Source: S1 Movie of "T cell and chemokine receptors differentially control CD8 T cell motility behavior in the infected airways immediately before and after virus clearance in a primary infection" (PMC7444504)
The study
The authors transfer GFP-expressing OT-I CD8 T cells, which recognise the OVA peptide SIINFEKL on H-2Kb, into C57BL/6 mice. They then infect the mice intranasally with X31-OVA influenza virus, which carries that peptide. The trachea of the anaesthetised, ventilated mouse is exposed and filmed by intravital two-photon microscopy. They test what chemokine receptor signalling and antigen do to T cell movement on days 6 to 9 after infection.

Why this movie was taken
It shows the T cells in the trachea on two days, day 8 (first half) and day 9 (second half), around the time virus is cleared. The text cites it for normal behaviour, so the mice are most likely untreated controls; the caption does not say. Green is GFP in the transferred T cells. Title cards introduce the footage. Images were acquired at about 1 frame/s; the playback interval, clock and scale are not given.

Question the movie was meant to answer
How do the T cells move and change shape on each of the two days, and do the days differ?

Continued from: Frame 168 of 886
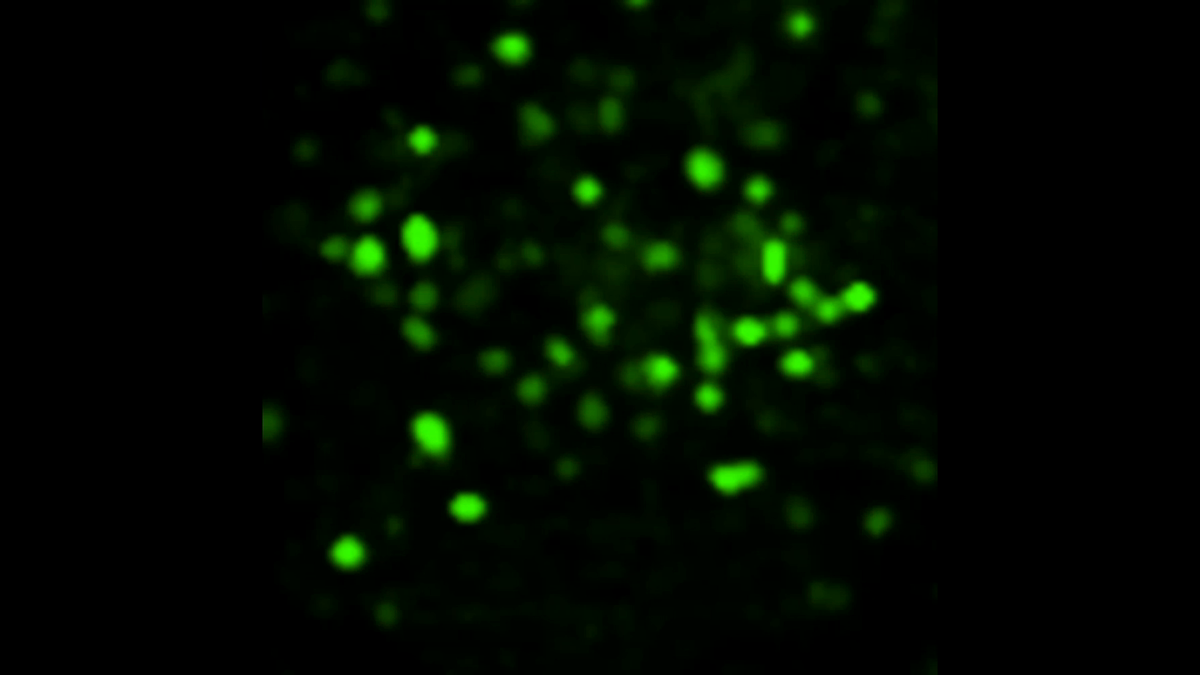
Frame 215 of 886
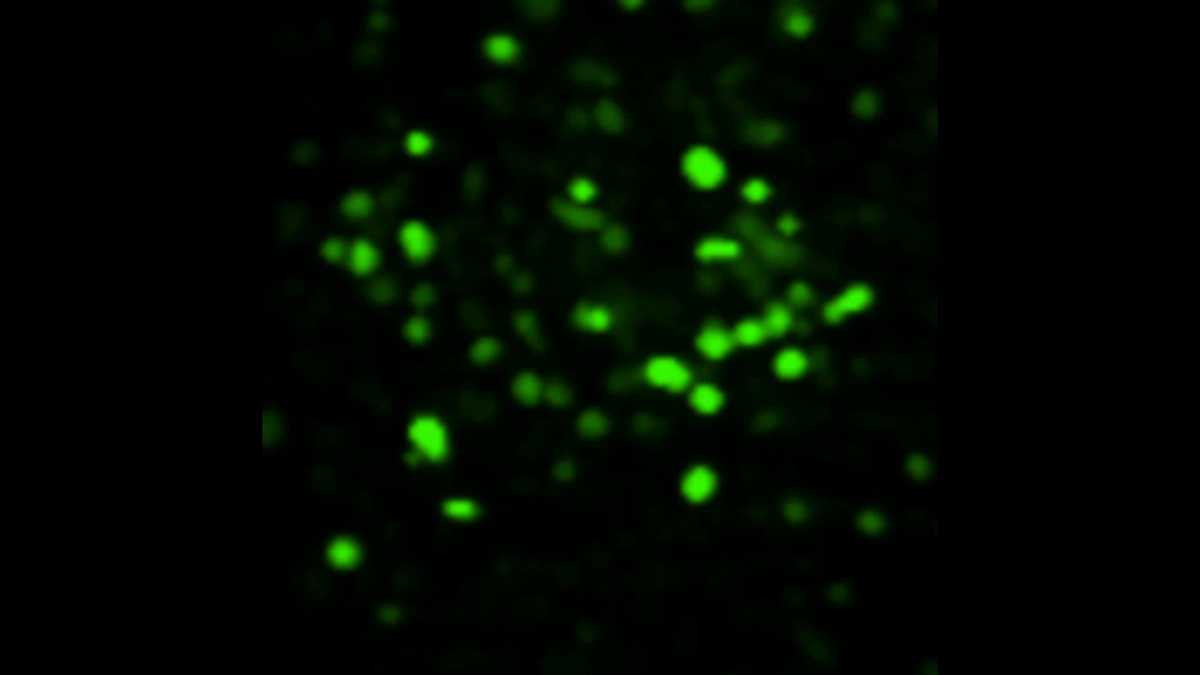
The day 8 OT-I cells switch between crawling and stopping within this interval, so "holder" and "mover" are better read as temporary states than as fixed groups. The cell that left the crowd shortens into a round body about one cell width back from its furthest reach, then stays put. Its stretched front probably lost grip and was drawn in as polarity collapsed, which would fit meeting antigen or a local adhesion cue, or simply a pause between bouts of crawling.

Below the large round cell, the second mover pulls into a compact form, turns back toward the stationary cell it had left, then stretches again and leaves in a new direction, as expected of local searching. In the crowd, cells stretch into a continuous chain and then separate into compact bodies as they slide past one another; a shared guiding surface or the squeeze of neighbours could align them. Dimmer, probably deeper cells also elongate and travel. Most bright round cells nevertheless hold their sites, so any restraint acts locally while motility machinery elsewhere stays active.

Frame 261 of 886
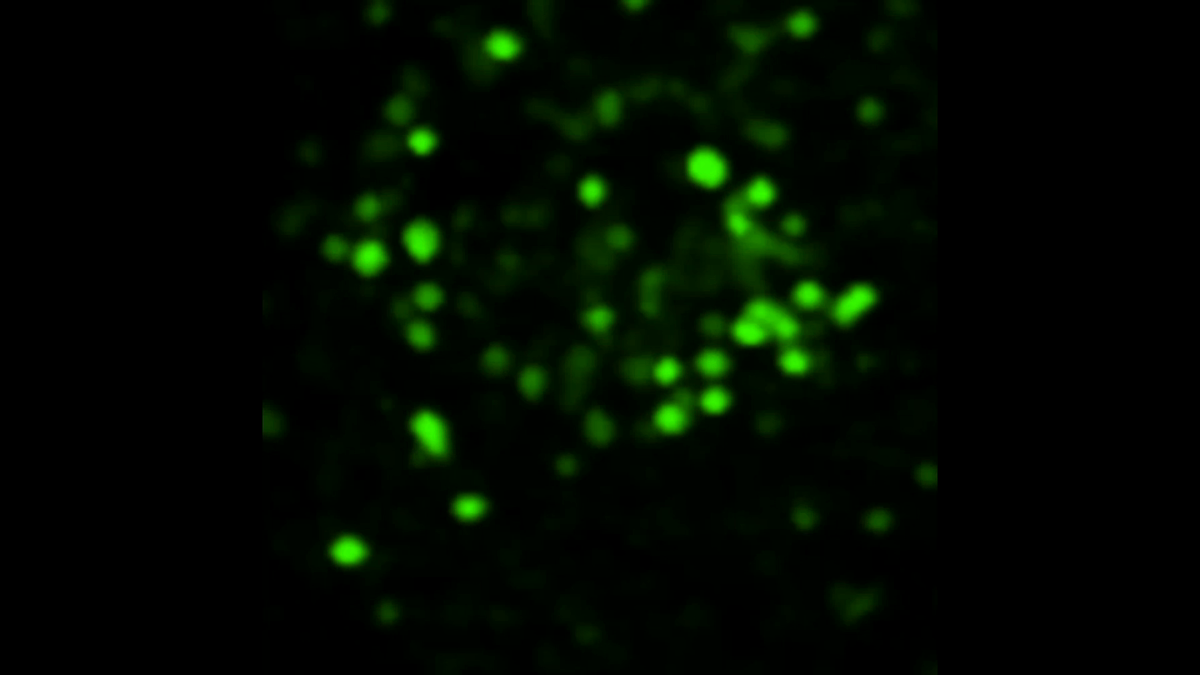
The day 8 OT-I cells show that rounding up can be brief and reversible, so it cannot be read as lasting antigen arrest. The bright cell below the large round one contracts and holds for several images, then extends and shifts about one cell width. In the crowd, one cell of an overlapping pair thins and stretches to a neighbour, then a compact cell appears just beyond it; it elongates, dims and slips toward the resting cell in sparser tissue, so it probably crawled deeper. A dim elongated cell elsewhere does the reverse, becoming rounder and brighter beside another. A further bright cell enters at the edge of the sparse region and elongates, so motile cells are not confined to the crowd. The large round cell and several neighbours still hold their sites, consistent with local restraint.

At about frame 248 every cell returns at once to its frame 120 place and shape. No T cell population could do this: the day 8 clip has restarted. The resting cell reappearing in the crowd is therefore not a new migration, and the remaining images to frame 261 are a second showing of the opening.

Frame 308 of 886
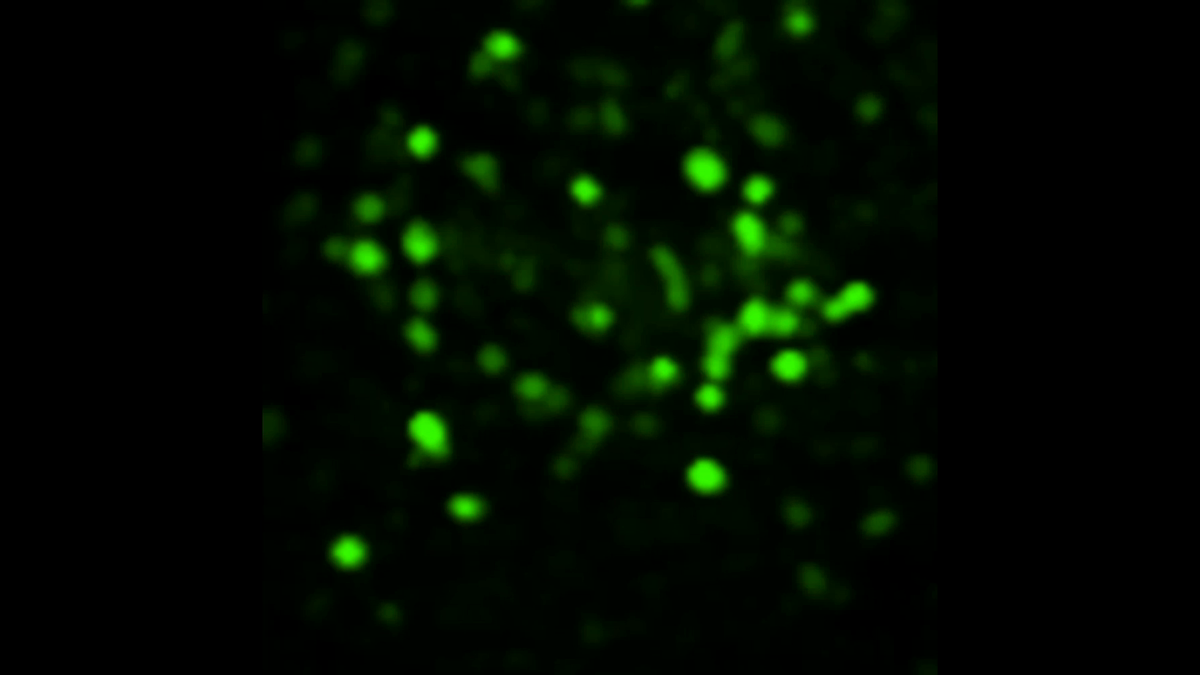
The day 8 OT-I cells do nothing new in this interval: the clip is on its second showing, so the cell that leaves the crowd is the same departure seen earlier. It adds no independent evidence about how often holders are released.

The repeat does let its stroke be read more closely. The cell slides past its neighbouring pair with a thin process pointing back toward its origin, probably a uropod still gripping. It reaches sideways until it is more than twice as long as wide, then the body shifts back about one cell width and rounds up. That order fits a front that failed to hold and recoiled onto the anchored rear, or a change of polarity.

The second mover, below the large round cell, leaves a stationary neighbour by more than two cell widths, compacts and turns back part of the way, staying on the same side rather than circling it. The path is longer than the displacement, which fits local searching or simple confinement.

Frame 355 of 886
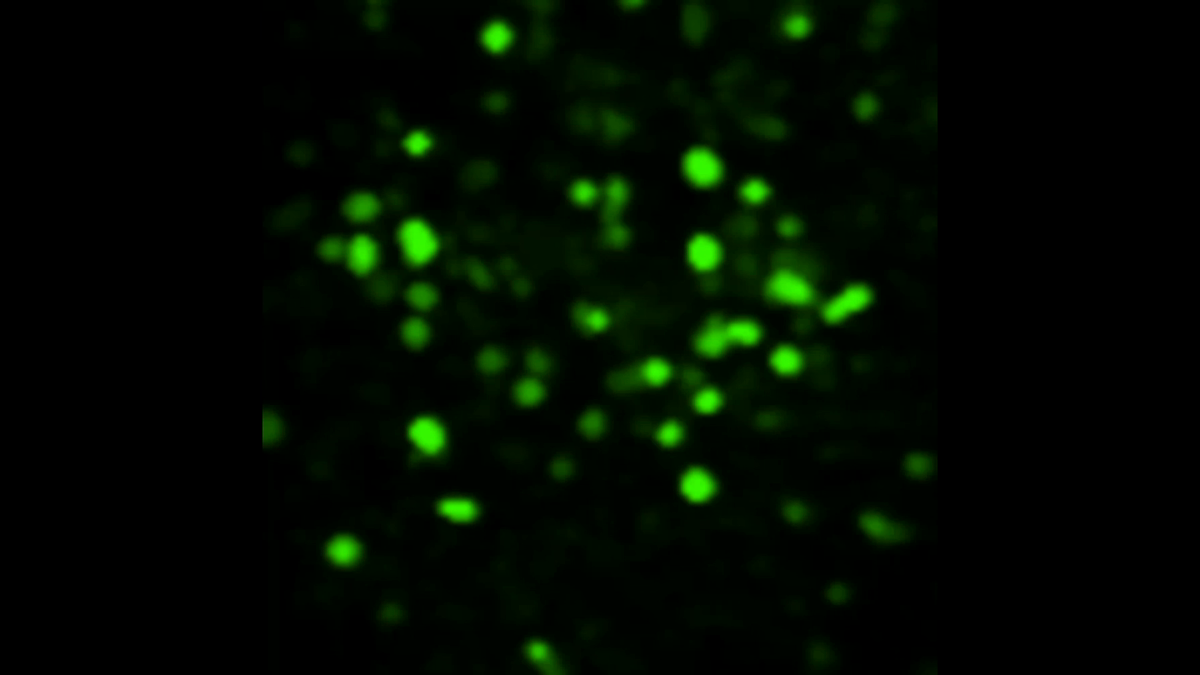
The day 8 OT-I cells add no new events here, because the repeated clip is passing again through the chain-forming stage. The diagonal chain in the crowd, its break-up into compact bodies, and the bright cell below the large round one crawling a little over one cell width and rounding up are the same cells and the same episodes as before. They must not be counted as cells aligning or stopping a second time.

The second view clarifies the chain's lower end. Its outline extends to a compact neighbour, the two merge for several images, and then a compact body appears beyond that neighbour. Brief contact and departure fit scanning or squeezing past better than stable engagement, though overlap leaves identities uncertain.

An elongated outline at the crowd's edge barely moves over the whole clip, so elongation alone does not prove crawling; it could be an anchored polarised cell or two touching cells.

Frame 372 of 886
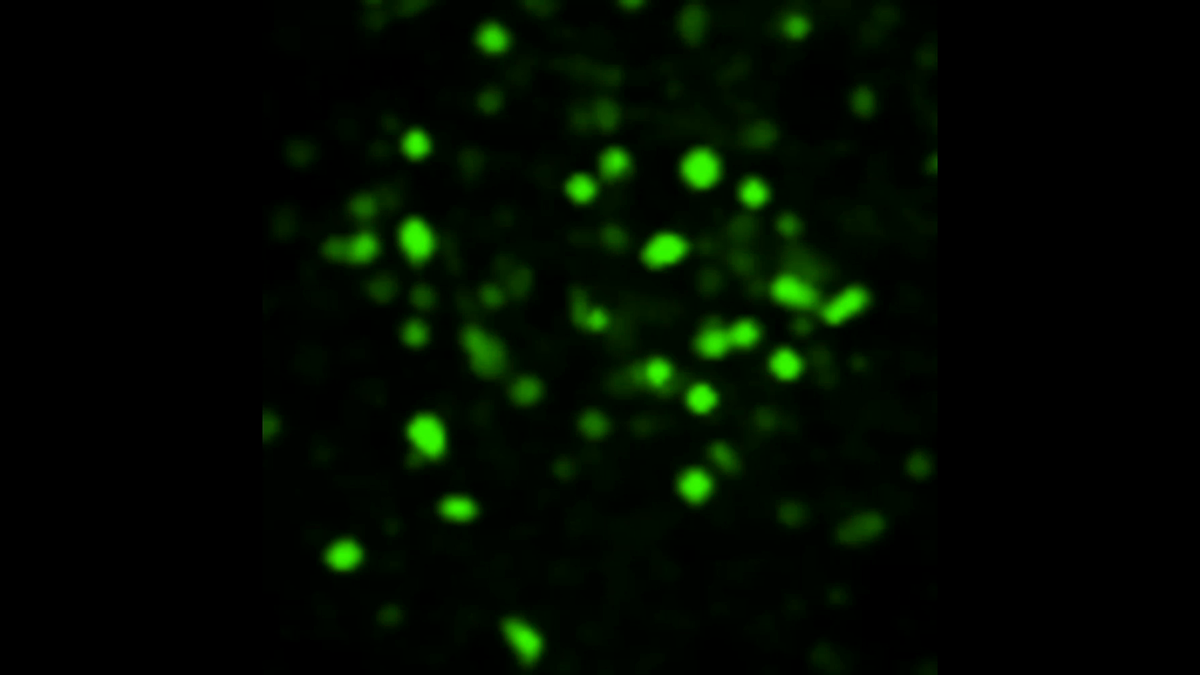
The day 8 OT-I cells reach the last images of the repeated clip, so nothing happens here for the first time, but one crawling stroke can be read clearly. The bright cell below the large round one ends its hold, flattens, then pushes out away from the crowd until it is about twice as long as wide with its rear still near the old site. The rear then draws in, leaving a shorter, thicker cell about one cell width on. That order fits actin-driven extension followed by myosin contraction, and shows its earlier rounding was a pause.

In the crowd, the compact cell that had emerged from the chain stretches, dims and slips between two round neighbours that barely move. It probably passes slightly beneath them, using a gap in the tissue.

Most other bright cells hold, including one that stays elongated, so over the day 8 clip motility starts cell by cell rather than tissue-wide. What releases each cell, whether lost antigen contact, adhesion or a fresh cue, remains unseen.

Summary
In influenza-infected trachea, effector OT-I cells find SIINFEKL-bearing targets by crawling: actin extends the front, myosin retracts the rear, and adhesion, chemokine and antigen signals set grip and pace. After a title card, the day 8 clip runs from frame 120 to about 247 as 30 distinct images, each held about four frames, then plays again unchanged to frame 373; the repeat adds no new events. No clock is shown. Several dozen untreated cells are present, dense in one region and sparse elsewhere. Most bright cells hold while one elongates, leaves the crowd by about three cell widths (frame 168), recoils about one width and rounds up. A second leaves a stationary neighbour, turns back, departs sideways, pauses, then advances about one cell width (by frame 245). Cells also form brief chains and squeeze past each other, and one enters from the field's edge. Between a third and a half of the 42 brightest cells stay within about one cell width throughout. Restraint therefore acts locally while motility machinery stays available; its molecular cause is not visible. After a day 9 card, frames 495–766 show a busier field, also played twice.

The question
The movie answers this for one clip per day. On day 8, OT-I cells are heterogeneous: many stay compact and local, while others alternate between stretched crawling and rounded pauses. This start-and-stop behaviour agrees with earlier day 8 tracking in the same model [PMC5028057]. Shape and speed are imperfectly linked: one elongated outline hardly moves, and rounded cells can resume crawling. The day 9 clip differs clearly. It shows about twice as many bright cells, more elongated outlines, and widespread displacement: well-separated cells typically shift about 0.4 cell width between images, against about 0.1 on day 8. A few round cells still hold. The numbers are approximate, because crowding confuses identities, touching cells inflate elongation, and the image interval is not stated for either clip. The direction agrees with the earlier study, which found faster but locally confined movement on day 9, and in which blocking the SIINFEKL–H-2Kb complex on day 7 raised speed [PMC5028057]. Release from antigen is therefore plausible, but this movie shows neither antigen nor chemokine, and one field per day cannot exclude differences between mice or sites.

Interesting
1. Bright cells in the sparse region hold almost the same sites through the day 8 clip, whereas many movers start in or near the crowd. Local antigen, adhesion or matrix could anchor them, or they could be unhealthy. Holding: fairly sure; regional difference: tentative. Test with viral antigen and viability labels, a calcium reporter, and peptide–MHC or integrin blockade.

2. Crowd cells align in a short chain, then separate (frames 173–219). They may share a matrix or vessel guide, or squeeze past one another. Moderately sure of the alignment, unsure of cell identities because outlines overlap; it is one episode, shown twice. Test with vessel dye, matrix labelling, and sparse two-colour labelling in three dimensions.

3. One day 8 cell moves more than two cell widths from a stationary neighbour, turns back to within about one width of its start (frame 191), then leaves another way. It may be rescanning an antigen-presenting or adhesive site, or be physically confined. Low confidence, from one cell. Test whether return paths exceed random-walk expectation and fall with infection lacking OVA peptide.

